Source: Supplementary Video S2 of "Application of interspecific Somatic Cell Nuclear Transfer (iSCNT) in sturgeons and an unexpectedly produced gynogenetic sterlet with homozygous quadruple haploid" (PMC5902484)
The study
The authors test whether nuclear transfer can be applied to sturgeons. Single cells dissociated from a caudal fin of Russian sturgeon (Acipenser gueldenstaedtii, tetraploid) are injected into the animal pole of non-enucleated, non-activated eggs of sterlet (Acipenser ruthenus, diploid). Injected eggs are held for 30 min in artificial coelomic fluid, then activated with water without sperm and cultured at 15 °C.

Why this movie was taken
It records one nuclear-transfer embryo alive, seen from the side, at 5 days post activation; a companion video (S1) gives the frontal view. There is one panel and no control in the frame. No stain or fluorescent marker is described, so colours are taken to be the natural appearance of the embryo. The outer chorion layers were removed with forceps at 10 h post activation, and the inner layer at 5–6 days. No scale, clock or frame interval is given, and many frames are repeats.

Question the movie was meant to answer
What do the form of this embryo and any movement in it, including in the heart region, look like in side view at this stage?

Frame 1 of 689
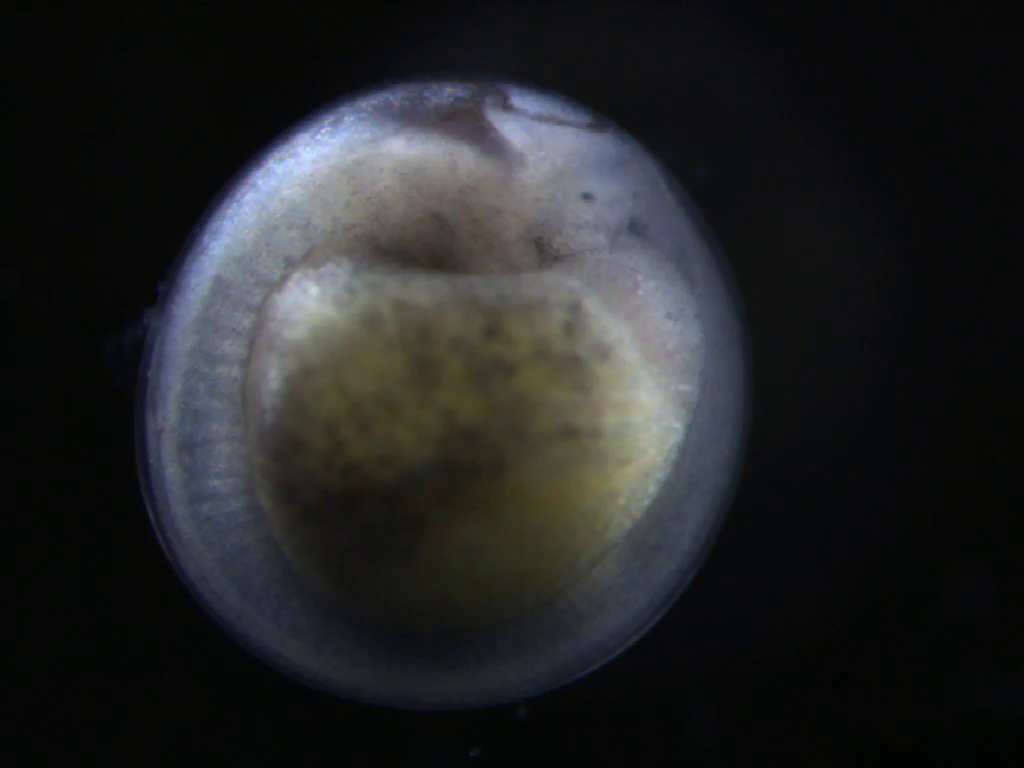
This is a sturgeon embryo near hatching age, curled around its yolk. Sturgeon eggs cleave completely, but the yolk-laden vegetal cells are extraembryonic: they serve only as food, and the endoderm grows round them so that the yolk ends up inside the gut (PMC11169612). In normal sturgeon embryos, the tubular heart forms beneath the head, against the front of the yolk, and begins beating before hatching; trunk muscle twitches arise separately from the somites.

Here a fin cell from Russian sturgeon was injected into a sterlet egg that kept its own nucleus, and no sperm was added. The movie tests whether such an egg can build a body with working muscle and heart. Its form alone cannot show which genome is directing development.

The embryo has clearly passed gastrulation and neurulation and has a head-to-tail axis. The head carries a small pigmented spot, probably the eye rudiment, and a dark cleft over its back may be the hindbrain ventricle. Regular transverse bands along the trunk indicate segmented somites, and the translucent tail wraps round the yolk toward the head. The yolk mass is still large, so much of the food reserve remains. A rounded, pale, partly flushed chamber bulges beneath the head against the front of the yolk; this is the likely heart region, while the shaded recess behind it is probably the flank under the hind part of the head. One still frame cannot show whether anything beats.

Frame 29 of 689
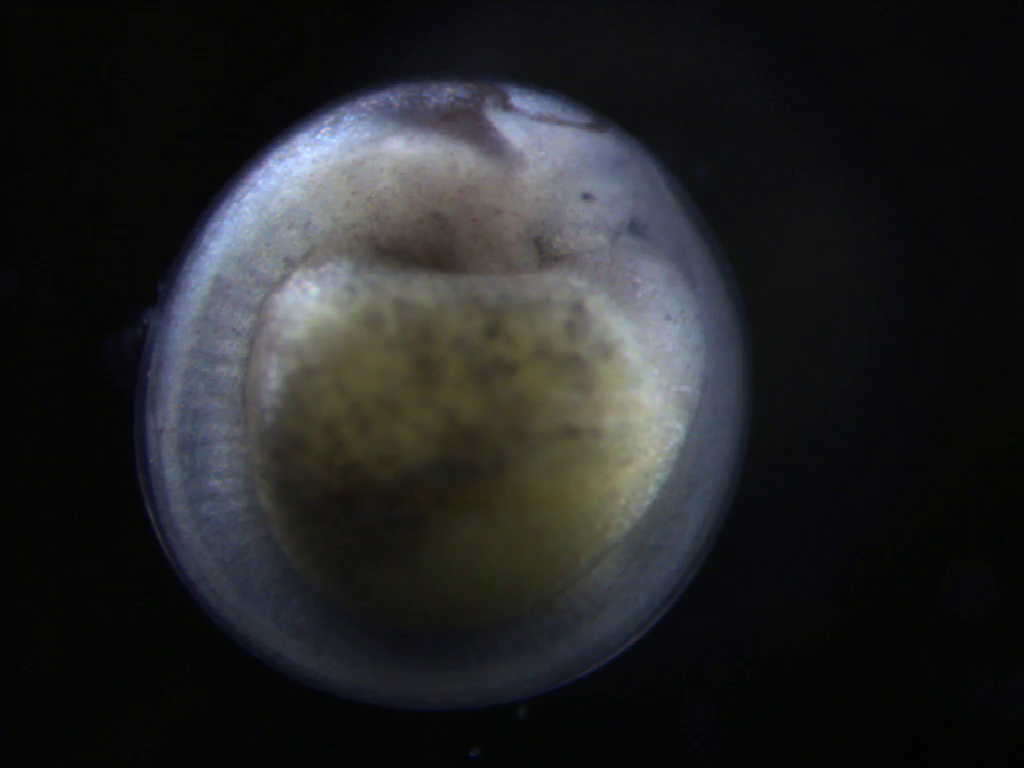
The first sign of local movement is in the chamber below and in front of the head, beside the front of the yolk. Its wall looks pinkish and translucent at first, but now appears paler and fuller, and small dark specks on it have become more distinct. The eye spot, somites and tail hold their positions, so this is not a trunk twitch or the embryo rolling; only the front of the yolk is nudged very slightly toward the chamber, as a local pull or push would do.

This place fits the pericardial region. One explanation is that the heart tube beneath has changed phase, shifting blood or pericardial fluid and altering how its wall bulges and scatters light. In other fish embryos, such pulses come from cardiac muscle itself, before nerves control it. One change does not establish a heartbeat; the chamber would have to alternate repeatedly between these states. Nor can movement show whether blood circulates or which genome is active.

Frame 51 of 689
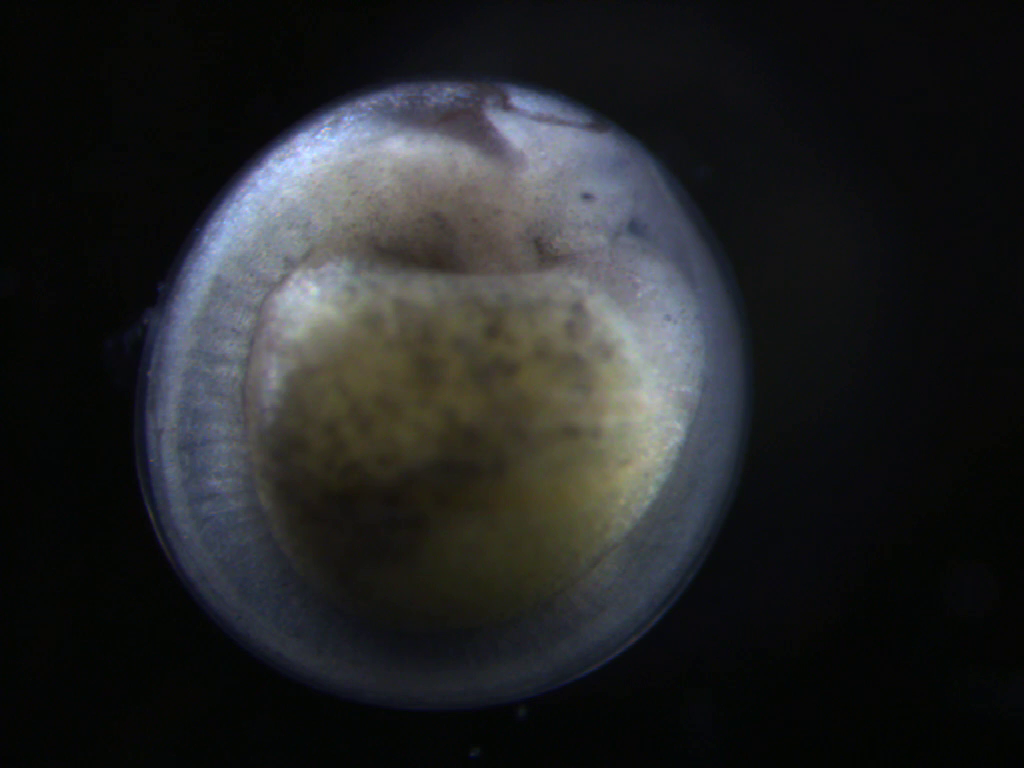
The embryo gives no new information over this interval, because the same view is repeated. The chamber in front of the yolk therefore keeps the paler, fuller look it had just reached, and the somites, tail, eye spot and the shaded recess behind the head are unchanged.

The alternation needed to call the earlier change a heartbeat has not appeared yet, but its absence counts neither for nor against one. A repeated view would hide both a beat and a trunk twitch, so it shows neither a cardiac pause nor resting muscle. The single change seen so far could still be a heart changing phase or one shift of fluid beneath the chamber wall.

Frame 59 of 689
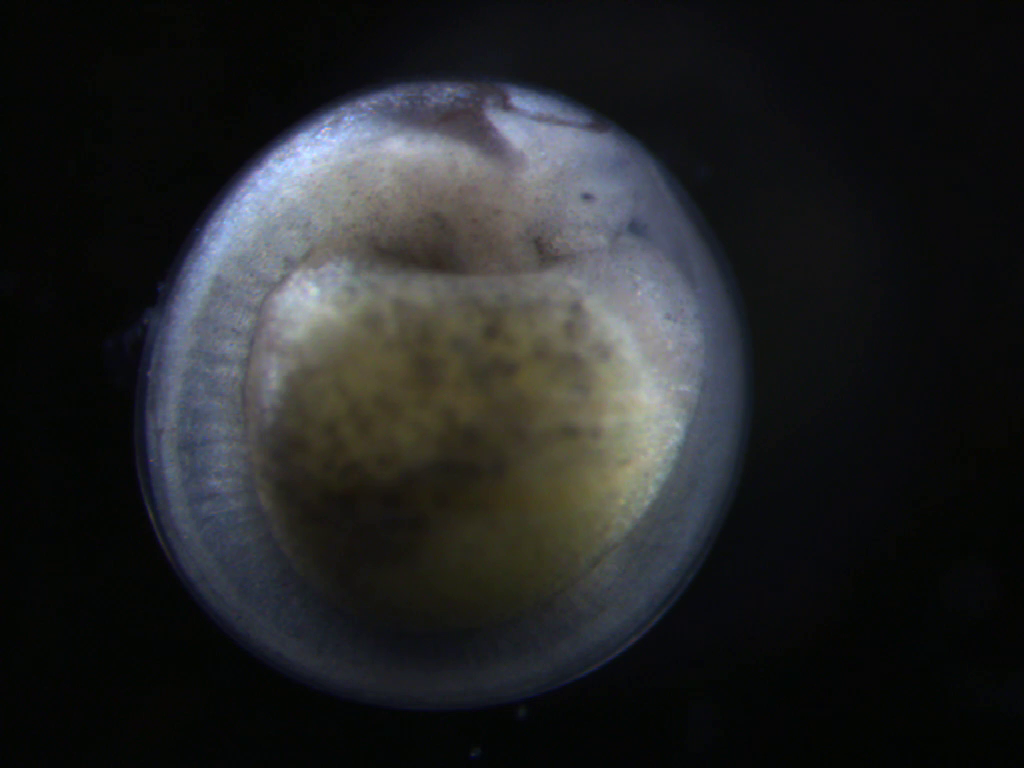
The chamber in front of the yolk changes again while the rest of the embryo rests, and this time it partly reverses. At the previous frame its wall was pale along the yolk, with a flushed, more translucent patch close beneath the head. Now the flush lies lower, beside the front of the yolk, and the part under the head has become paler. The eye spot, somites and yolk surface stay in place, so trunk muscle or a rolling embryo is unlikely to be the cause.

A return toward the earlier state makes a heartbeat more plausible. Probably the heart tube beneath the wall is contracting in one part and relaxing or filling in another, displacing blood or pericardial fluid. In other fish embryos, contraction runs from the yolk-side inflow toward the head. Two frames cannot give that direction here: the shifting tint could be blood, the heart wall or fluid above it. Regular repetition is still needed.

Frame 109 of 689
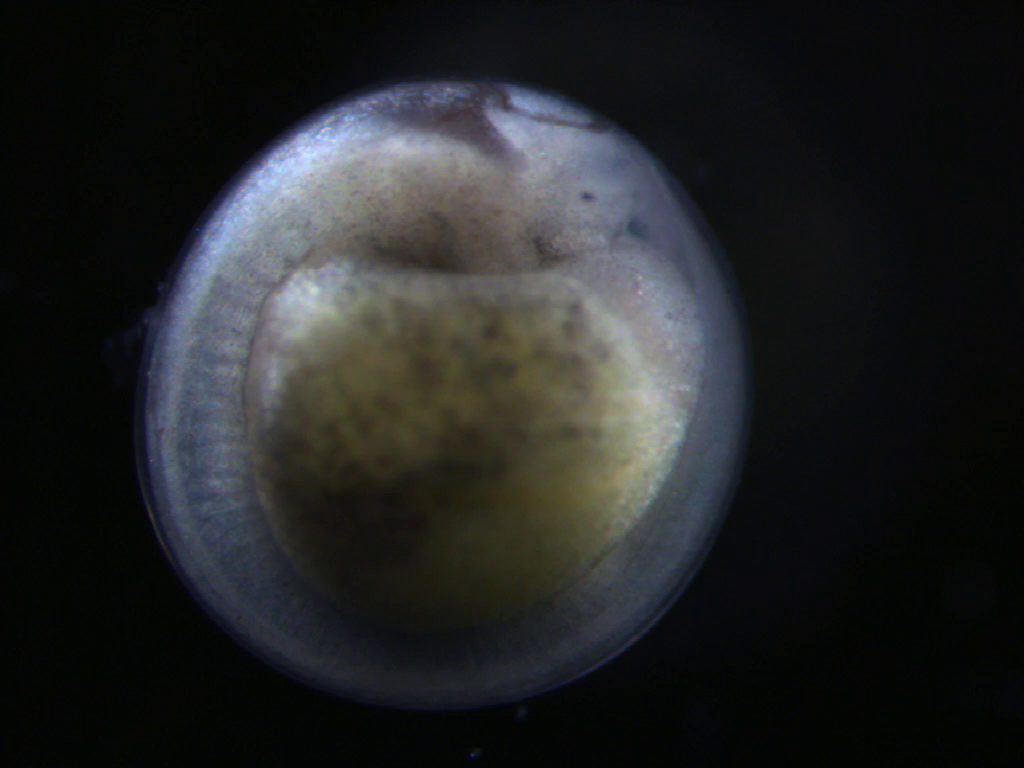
The chamber in front of the yolk changes once more and now looks much as it did at the start, which strengthens the case for a beating heart. At the previous frame the flush lay low beside the yolk and the wall under the head was pale. Now the flushed, more translucent zone also reaches close beneath the head, with small bright glints on the wall there, and it still runs down along the front of the yolk. The head, eye spot, somites and yolk surface do not move, so neither a trunk twitch nor the embryo rolling explains it.

The chamber has thus passed through three different forms, pale and full, flushed low, then flushed up to the head, and come back to its first one. A single drift of fluid would not be expected to return like this. Probably the heart muscle is contracting and relaxing beneath the thin wall, moving blood or pericardial fluid. One round, seen as three brief views with repeated frames between them, gives no heart rate, direction of pumping or proof of circulation.

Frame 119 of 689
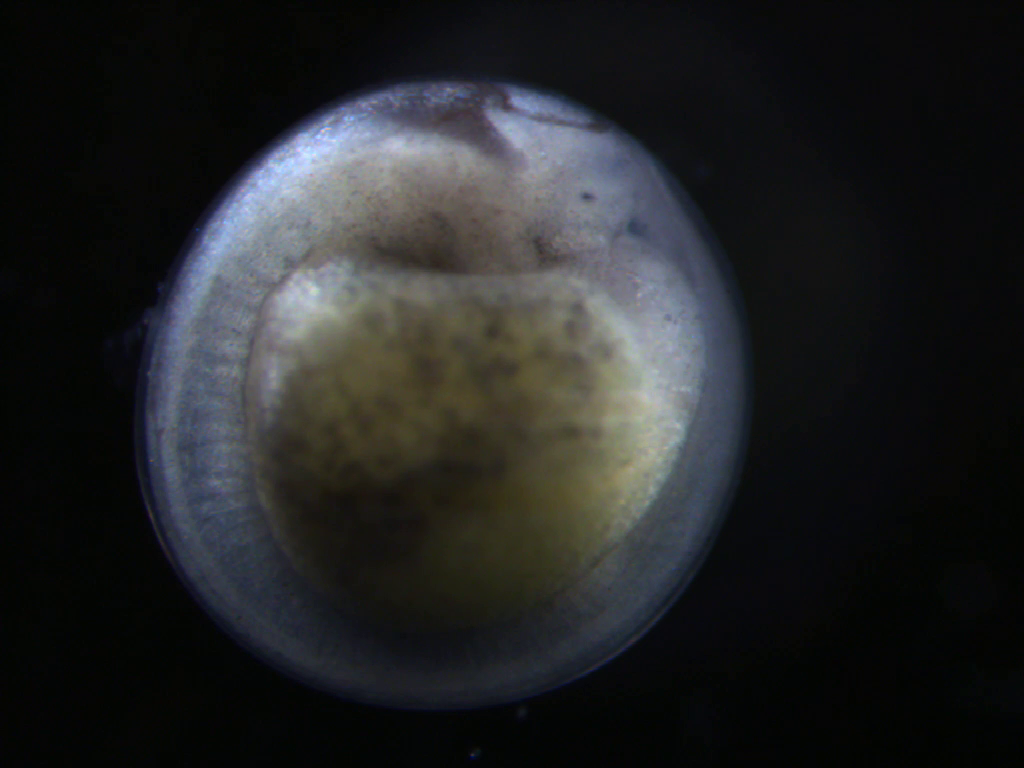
The heart region moves into its paler, fuller phase again, as it did early in the movie, so a second round of the same changes begins, as a contracting and refilling heart would make it do. At the previous frame the flushed, translucent zone ran from under the head down along the front of the yolk. It has now shrunk to a small patch in the corner between head and yolk, while the outer and lower wall has whitened and bulges very slightly. The nearby front of the yolk is nudged slightly toward the chamber, while the eye spot and somites stay fixed, so the force is local and mechanical, not just a change of tint.

The heart muscle beneath is probably changing phase, moving blood or pericardial fluid away from one part of the chamber and into another. The pale phase could be either filling or emptying, because the heart's own walls are not resolved. Passive fluid drift now looks less likely, but rhythm and circulation remain unproven.

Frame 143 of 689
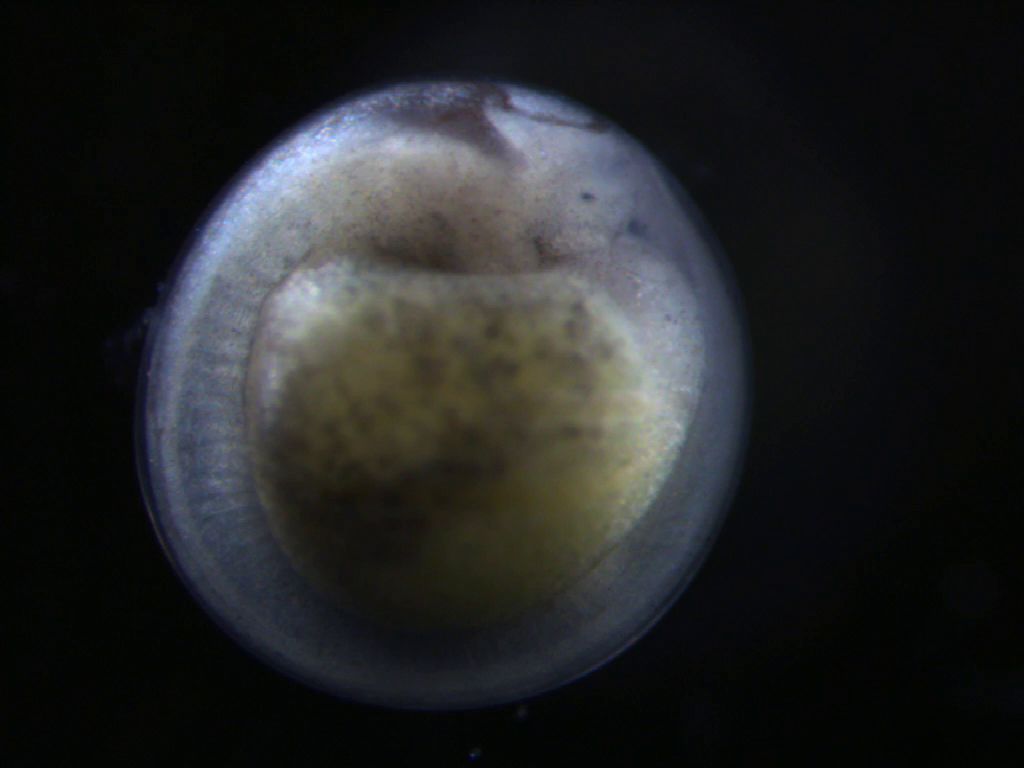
The embryo gives no new information here, because the view taken at the last change is simply repeated. Its heart region therefore still shows the paler, fuller phase, with the flushed patch confined to the corner between head and yolk, and the somites, eye spot and yolk are unchanged.

This apparent hold cannot be read as the heart's pause between contractions, nor as evidence about whether the earlier shifts were abrupt or gradual, because any beating between views would go unseen. The case for a heartbeat rests, as before, on the chamber returning to the same forms in the same order.

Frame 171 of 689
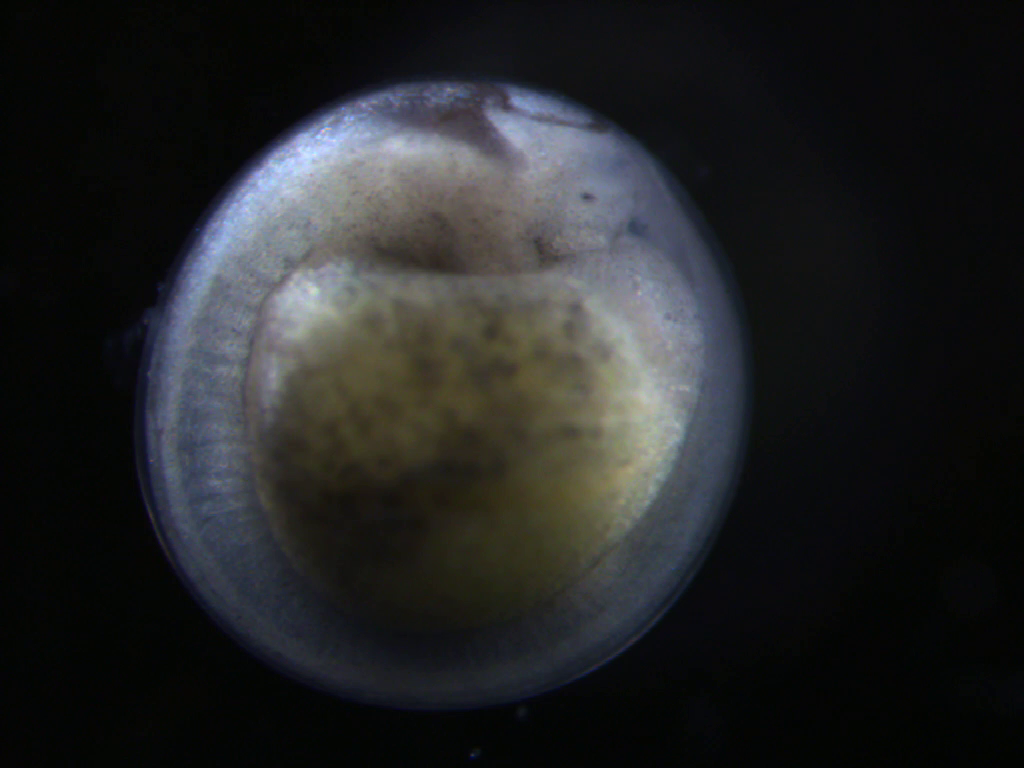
The heart region changes phase again, and the order of its states now seems to repeat, which is better evidence for a heartbeat than the earlier changes alone. The flushed, translucent patch in the corner between head and yolk gives way to a flush lower down, along the front of the yolk, while the wall beneath the head becomes paler and more rounded. The eye spot, somites and yolk stay still.

The same step followed the first pale state, so the chamber seems to pass through at least three forms in order, as parts of a heart tube filling and contracting in turn would produce. Probably blood or fluid is collecting near the yolk-side inflow as the region under the head changes shape, but the heart wall is unresolved, so filling, contraction and flow direction remain guesses.

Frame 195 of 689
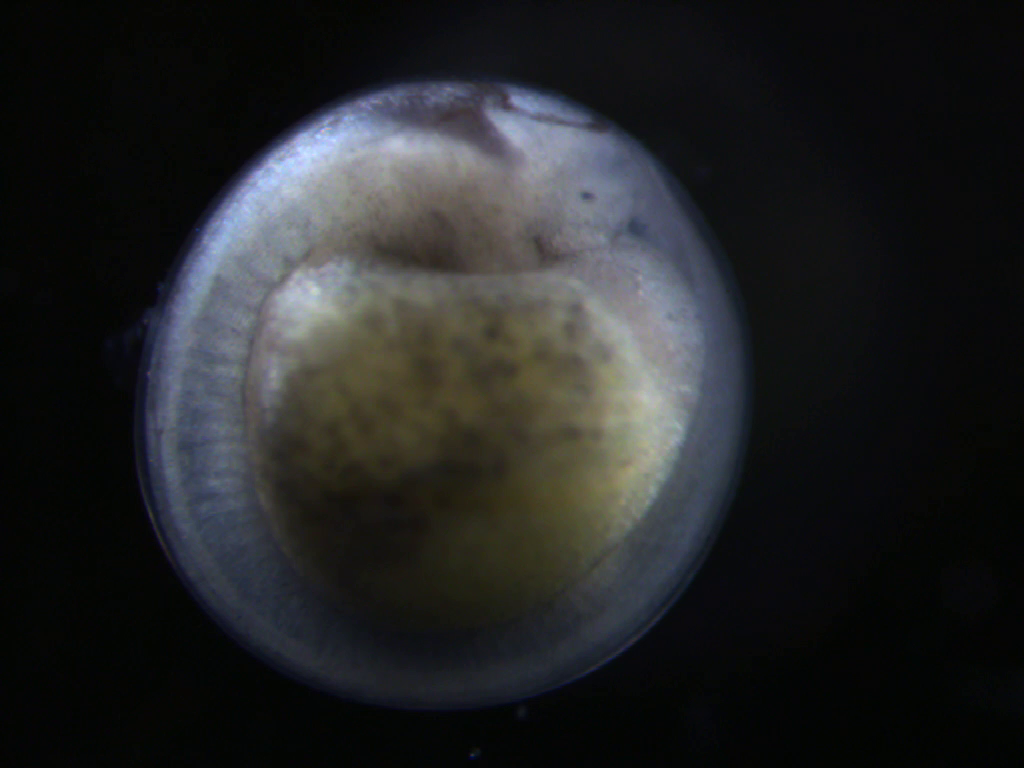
The heart region takes the next step in the same order as before, which makes a cyclic heartbeat the most likely explanation. The flush that lay low along the yolk now reaches up to the corner beneath the head, where the pale, rounded wall has become more translucent and carries small bright glints. The same look followed the low flush last time, before the chamber turned pale and full. The shift comes early in the interval and the new state then holds, while the eye spot, somites and yolk stay in place.

Probably blood or fluid has moved from the yolk-side part of the chamber toward the head as successive parts of the heart tube contract and fill. That fits the usual inflow-to-outflow direction in fish embryos, but the flush could also be the heart wall coming closer to the surface. No blood cells or vessels are resolved, so pumping is inferred, and the holds cannot be timed because frames are repeated.

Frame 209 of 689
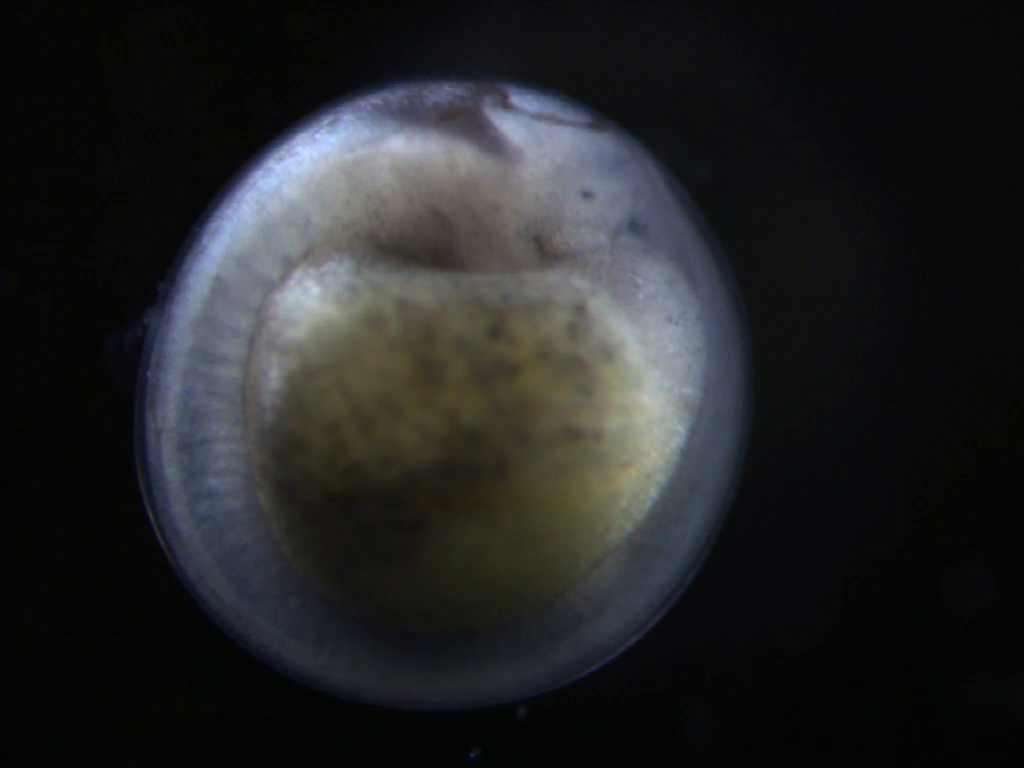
The heart region completes a second round of the same ordered changes, which makes a rhythmic heartbeat the best reading. The flush that ran from beneath the head down along the yolk shrinks to a patch in the corner between them. The outer wall turns pale again and bulges very slightly, while the eye spot, somites and trunk show no twitch.

This pale, fuller state was also noted at frames 29 and 119, so its returns are about 90 frames apart. That similar spacing is what self-exciting cardiac muscle would give, and random fluid drift would not. The focus begins to soften over the skin in this view, so it is not a replay of an earlier round. Without a known frame interval, the spacing gives no heart rate.

Probably the heart's contraction and refilling are redistributing blood or pericardial fluid beneath the thin wall. Which phase is contraction stays unclear, and no blood cells are resolved to show circulation.

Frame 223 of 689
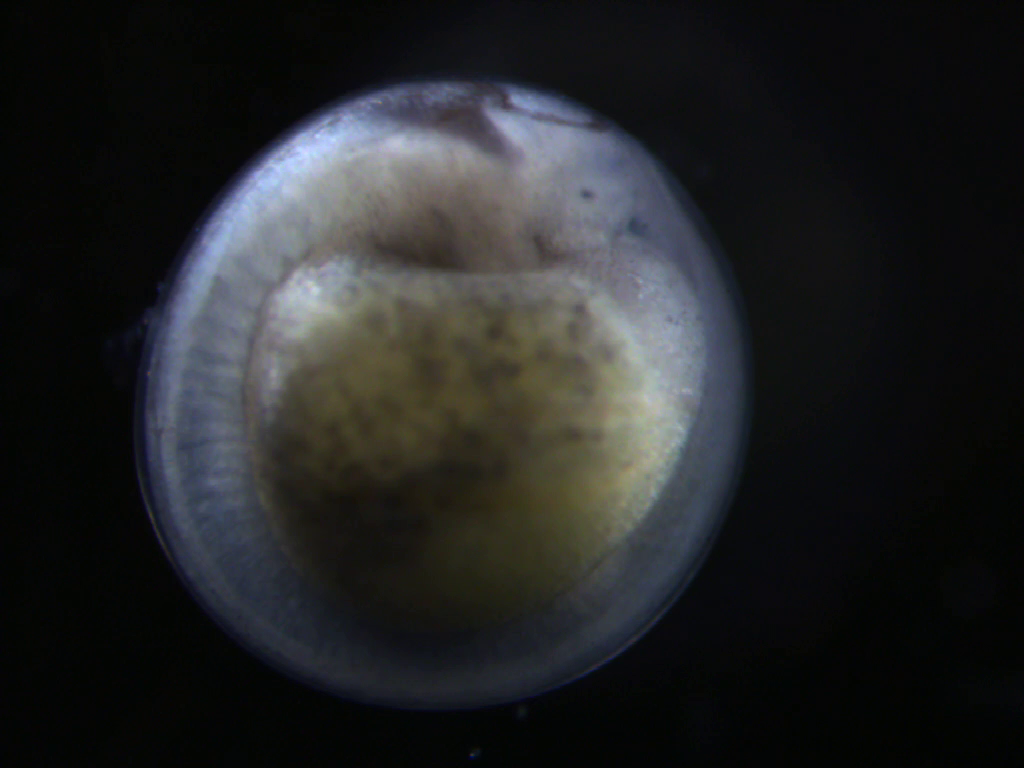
The embryo gives no new information over this interval, because the last view is repeated. Its heart region still shows the paler, fuller phase, with the flushed patch confined to the corner between head and yolk, and the eye spot, somites and yolk are unchanged.

This is the third time the pale state has seemed to hold, but each hold comes from repeated frames, so it does not show that the heart rests in this form. In other fish embryos, cardiac muscle does relax and the tube does refill before pacemaker cells fire again, but nothing here tells which of the three forms is that resting phase. What is regular is the order of the forms. If it continues, the low flush beside the yolk should return next.

